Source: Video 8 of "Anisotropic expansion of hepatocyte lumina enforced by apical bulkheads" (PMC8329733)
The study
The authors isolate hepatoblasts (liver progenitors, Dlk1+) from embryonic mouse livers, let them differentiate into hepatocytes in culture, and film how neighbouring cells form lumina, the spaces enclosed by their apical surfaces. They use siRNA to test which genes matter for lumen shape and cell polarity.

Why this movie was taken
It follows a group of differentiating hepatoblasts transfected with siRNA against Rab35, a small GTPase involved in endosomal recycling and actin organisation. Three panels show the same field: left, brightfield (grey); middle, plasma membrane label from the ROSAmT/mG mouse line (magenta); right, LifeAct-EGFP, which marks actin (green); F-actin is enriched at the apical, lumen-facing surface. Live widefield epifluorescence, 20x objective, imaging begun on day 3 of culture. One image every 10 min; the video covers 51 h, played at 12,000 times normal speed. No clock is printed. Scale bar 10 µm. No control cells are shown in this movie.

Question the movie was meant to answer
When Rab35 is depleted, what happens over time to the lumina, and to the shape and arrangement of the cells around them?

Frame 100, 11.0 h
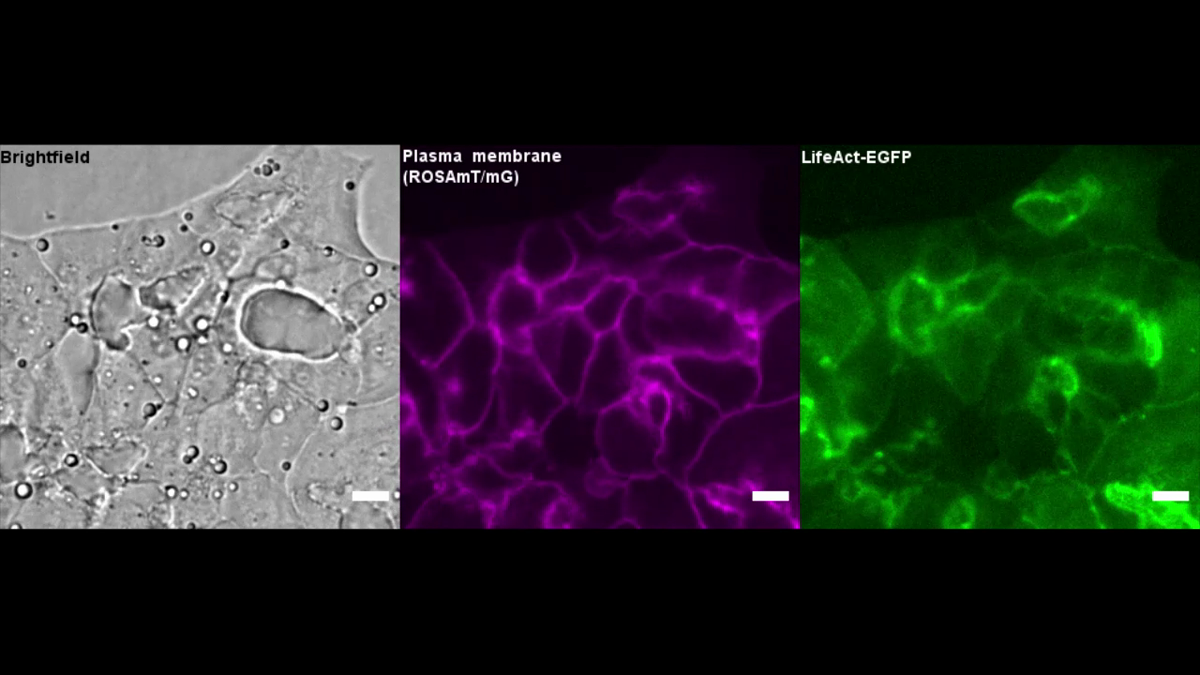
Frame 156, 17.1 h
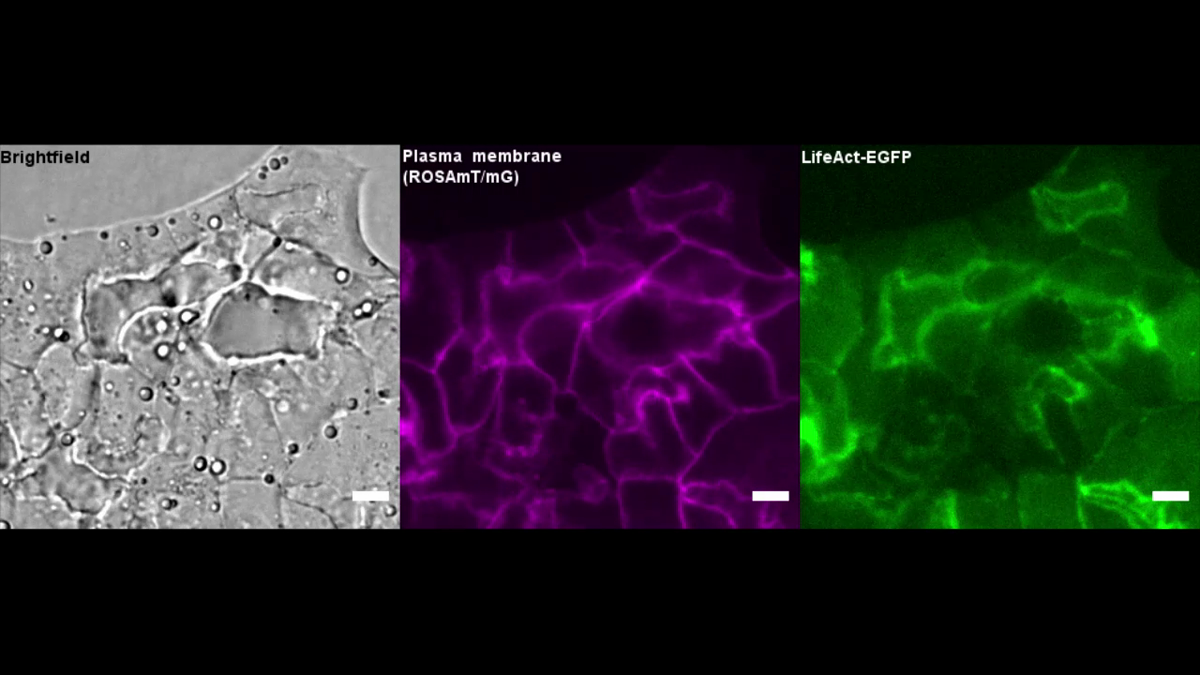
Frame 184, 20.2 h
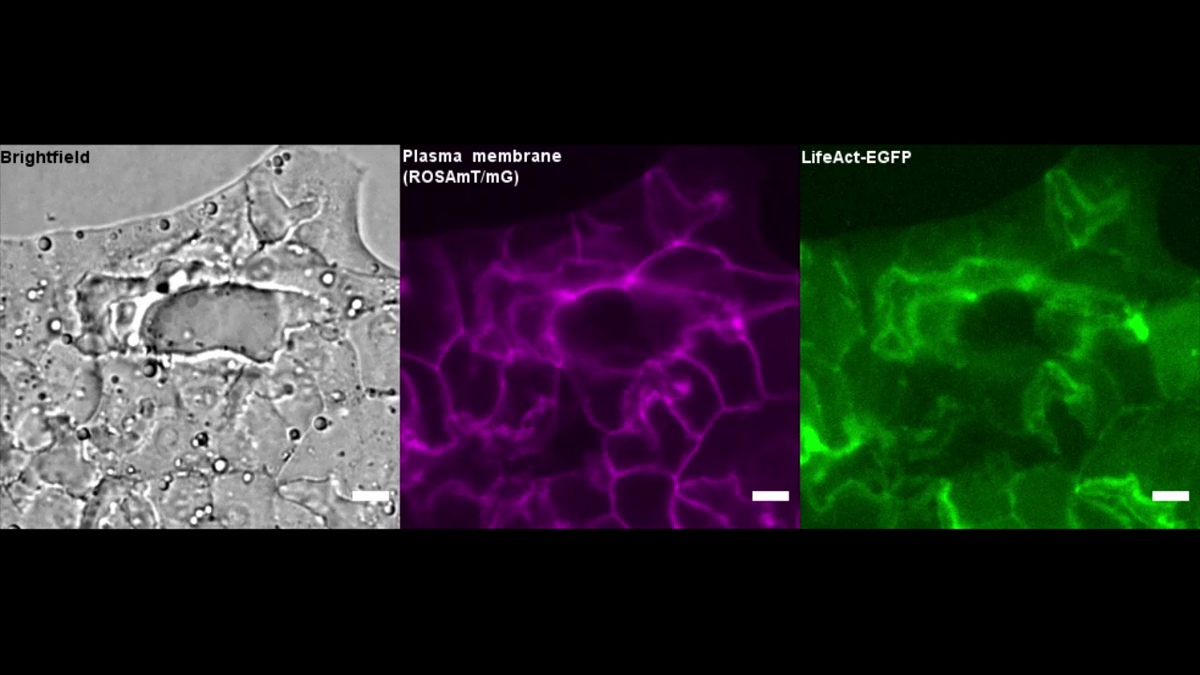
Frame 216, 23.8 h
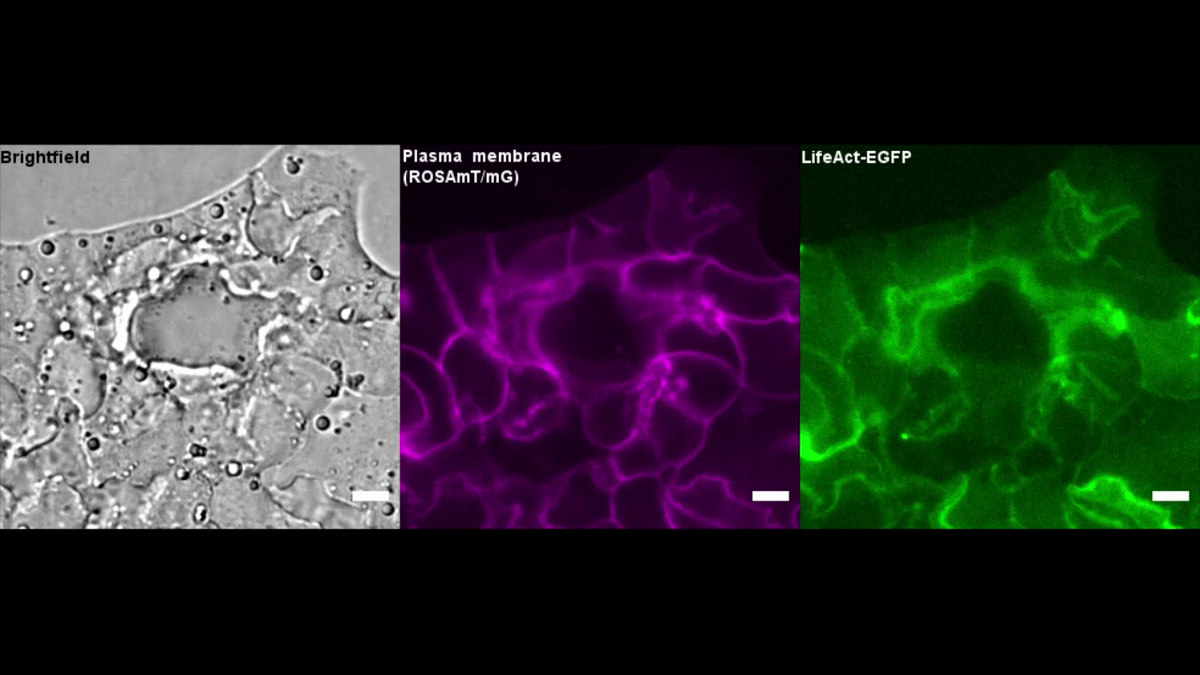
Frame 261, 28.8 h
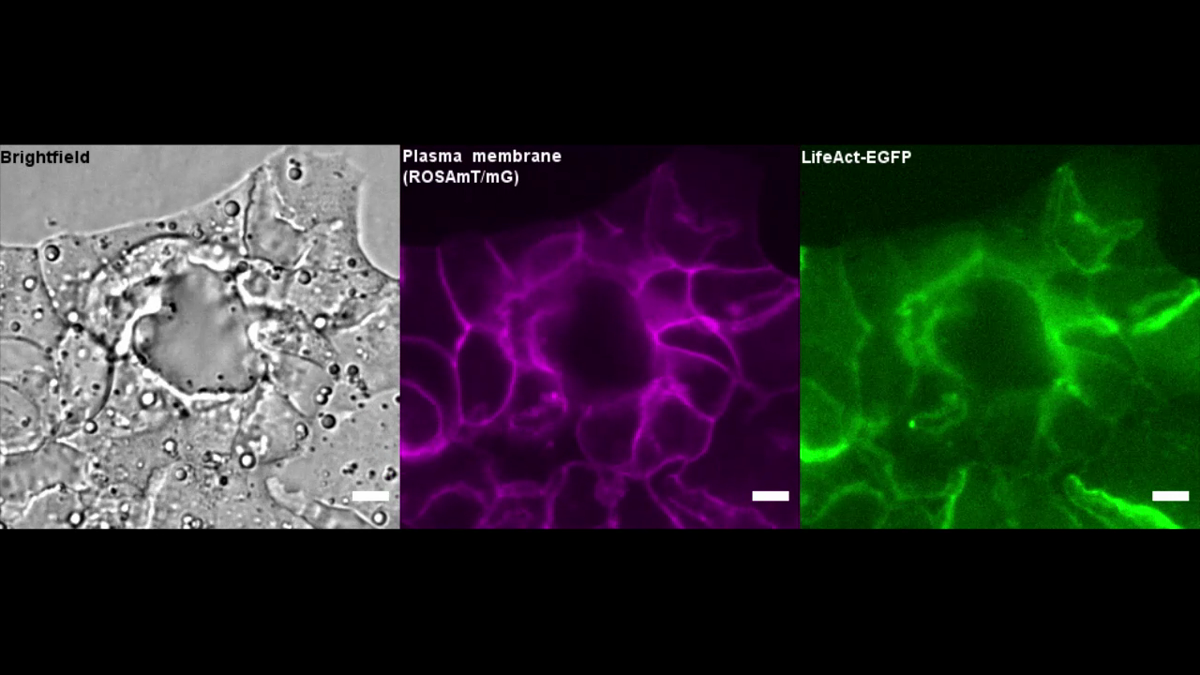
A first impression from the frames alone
Neighbouring lumina change reciprocally: the bent lumen fills, then closes as the large lumen advances on it. Seen: from about 13 to 17 h the two-lobed space opens into a bent lumen. From about 18 h the large lumen's facing wall turns smooth and convex, the cell between becomes a crescent, and by 20.2 h the bent lumen's actin-lined walls lie close together. Known: small lumina drain into larger ones in mouse blastocysts. Inference: a rounded lumen could become dominant by coarsening (fluid passing through leaky junctions or a hidden channel) or by mechanically crushing its neighbour. Either would make the final cyst a product of competition between lumina, as well as of how each lumen was specified. The order of events fits compression as well as fluid transfer.

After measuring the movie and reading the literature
One lumen abruptly shrinks as its neighbour swells
In one film of liver progenitors treated to lower Rab35, two neighbouring fluid spaces both grew for hours; then, within about ten minutes, one partly sagged and the other swelled, with no visible opening between them.

What cannot be tested comes first. This is one event in one movie, in one optical plane, with no dye and no control siRNA pair. Where the fluid went, and whether Rab35 loss matters, are open.

The first reader saw a bent lumen fill and then close as a larger neighbour advanced, and called the two reciprocal. The sequence is there, but its timing differs. From 13 to about 18.5 h both lumina grow, the bent one from about 390 to 570 µm2 and the large one from about 470 to 540, so slow drainage of one into the other does not describe this phase. Meanwhile the large lumen slides left and a small cell between it and the upper lobe thins to a line.

The reciprocal change is largely a step. Between consecutive images at 19.25 and 19.47 h the large lumen's outline gains 18%, the largest of 65 steps (median 1.6%), while the upper lobe falls from 10.3 to 8.5 and then 7.6 µm. Far tissue does not jump or lose focus.

The walls help to separate pushing from emptying. For almost two hours the lobe's far wall stays put while the near wall rises steadily, as pushing predicts. At the step the near wall does not jump; the far wall sags inward by about 6 px over two images, in both channels. The lobe therefore seems to lose fluid. The large lumen grows in the same interval, mainly away from the lobe, which makes transfer the likeliest route, at about even odds. After the step the near wall goes on rising and pushing probably flattens the rest.

Several results count against this or limit it. The shared wall shows no gap. The arm's outer wall retreats at different times in the two channels. Near-equal gain and loss, 122 and 128 µm2, lie within tracing error. A smaller step of the large lumen at frame 166 has no matching loss. Reshaping in depth is not excluded. And the bent lumen is not closed by 20.2 h: 353 µm2 remain then and about 100 at 27 h.

No other movie repeats it (0 of 4). In the other Rab35 movie, a 9% step as a small lumen vanishes is no larger than several others. The paper calls this outcome fusion of three lumina and shows 19 and 24 h. Its Fig. 5b shows canaliculi joined to a cyst, so an out-of-plane link is plausible. Lumen fluid exchange is known in theory; this is a possible new instance.

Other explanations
(a) Mechanical crushing. For: before the step the near wall rises while the far wall is still, and after it the near wall goes on rising, so pushing fits the slow changes on both sides of the step; an intervening cell is thinned to one line. Against it as the cause of the step: the far wall sags and the near wall does not jump. About 15% for the step; likely for the slow flattening after 19.8 h.
(b) Loss of the lobe's fluid elsewhere (medium, other canaliculi), with the large lumen spreading into the relaxed space. Same wall evidence; the gain away from the lobe is less well explained. About 15%.
(c) Reshaping in depth with no transfer: a slanted membrane band under the large lumen's corner at 175 is replaced by an upright wall at 177, and label rises over the lobe. Central darkness of the large lumen is unchanged, a weak test. About 20%.
(d) Focus, stage or splice artefact: far-field measures ordinary. Under 5%.
(e) Slow coarsening through leaky junctions: both lumina grow for over 5 h, so it does not describe the early phase; possible after 20 h.
(f) Open merger by loss of the shared wall: not seen in this plane.

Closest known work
Nearest: PMC8445475 (opened in passages), a theory in which neighbouring lumina exchange fluid and one drains into another, or they collide and merge; it cites Dumortier 2019 on the mouse blastocyst (not opened). Same: one lumen gains as its neighbour loses. Left as new: a possible 10-min step between two hepatocyte lumina after hours of joint growth, 1 event.
PMC8329733 (opened in passages and figures): same movie, outcome reported as fusion; no kinetics found.
PMC12238380 (opened in passages; abstract): lumen nucleation and fusion in MDCK, pancreatic and epiblast organoids, ending in one lumen; fusion results not read in detail.
PMC9930133 (opened in passages): canaliculi without bulkheads bear less pressure; passages read show no transfer between neighbouring lumina.
PMC13571819, PMC11607689, PMC10481669: abstract openings only.

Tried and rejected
Watershed oversegmented and was discarded. Areas come from hand traces and a radial brightfield trace of the large lumen. Upper-lobe height is unreliable after about frame 200. The first arm-width measure switched peaks and was replaced. Area-rate cross-correlation was not run: one step would dominate it. A first V7 test failed on code; rerun, it gave no distinguishable step. V7 areas use an approximate scale, so only relative steps are quoted.

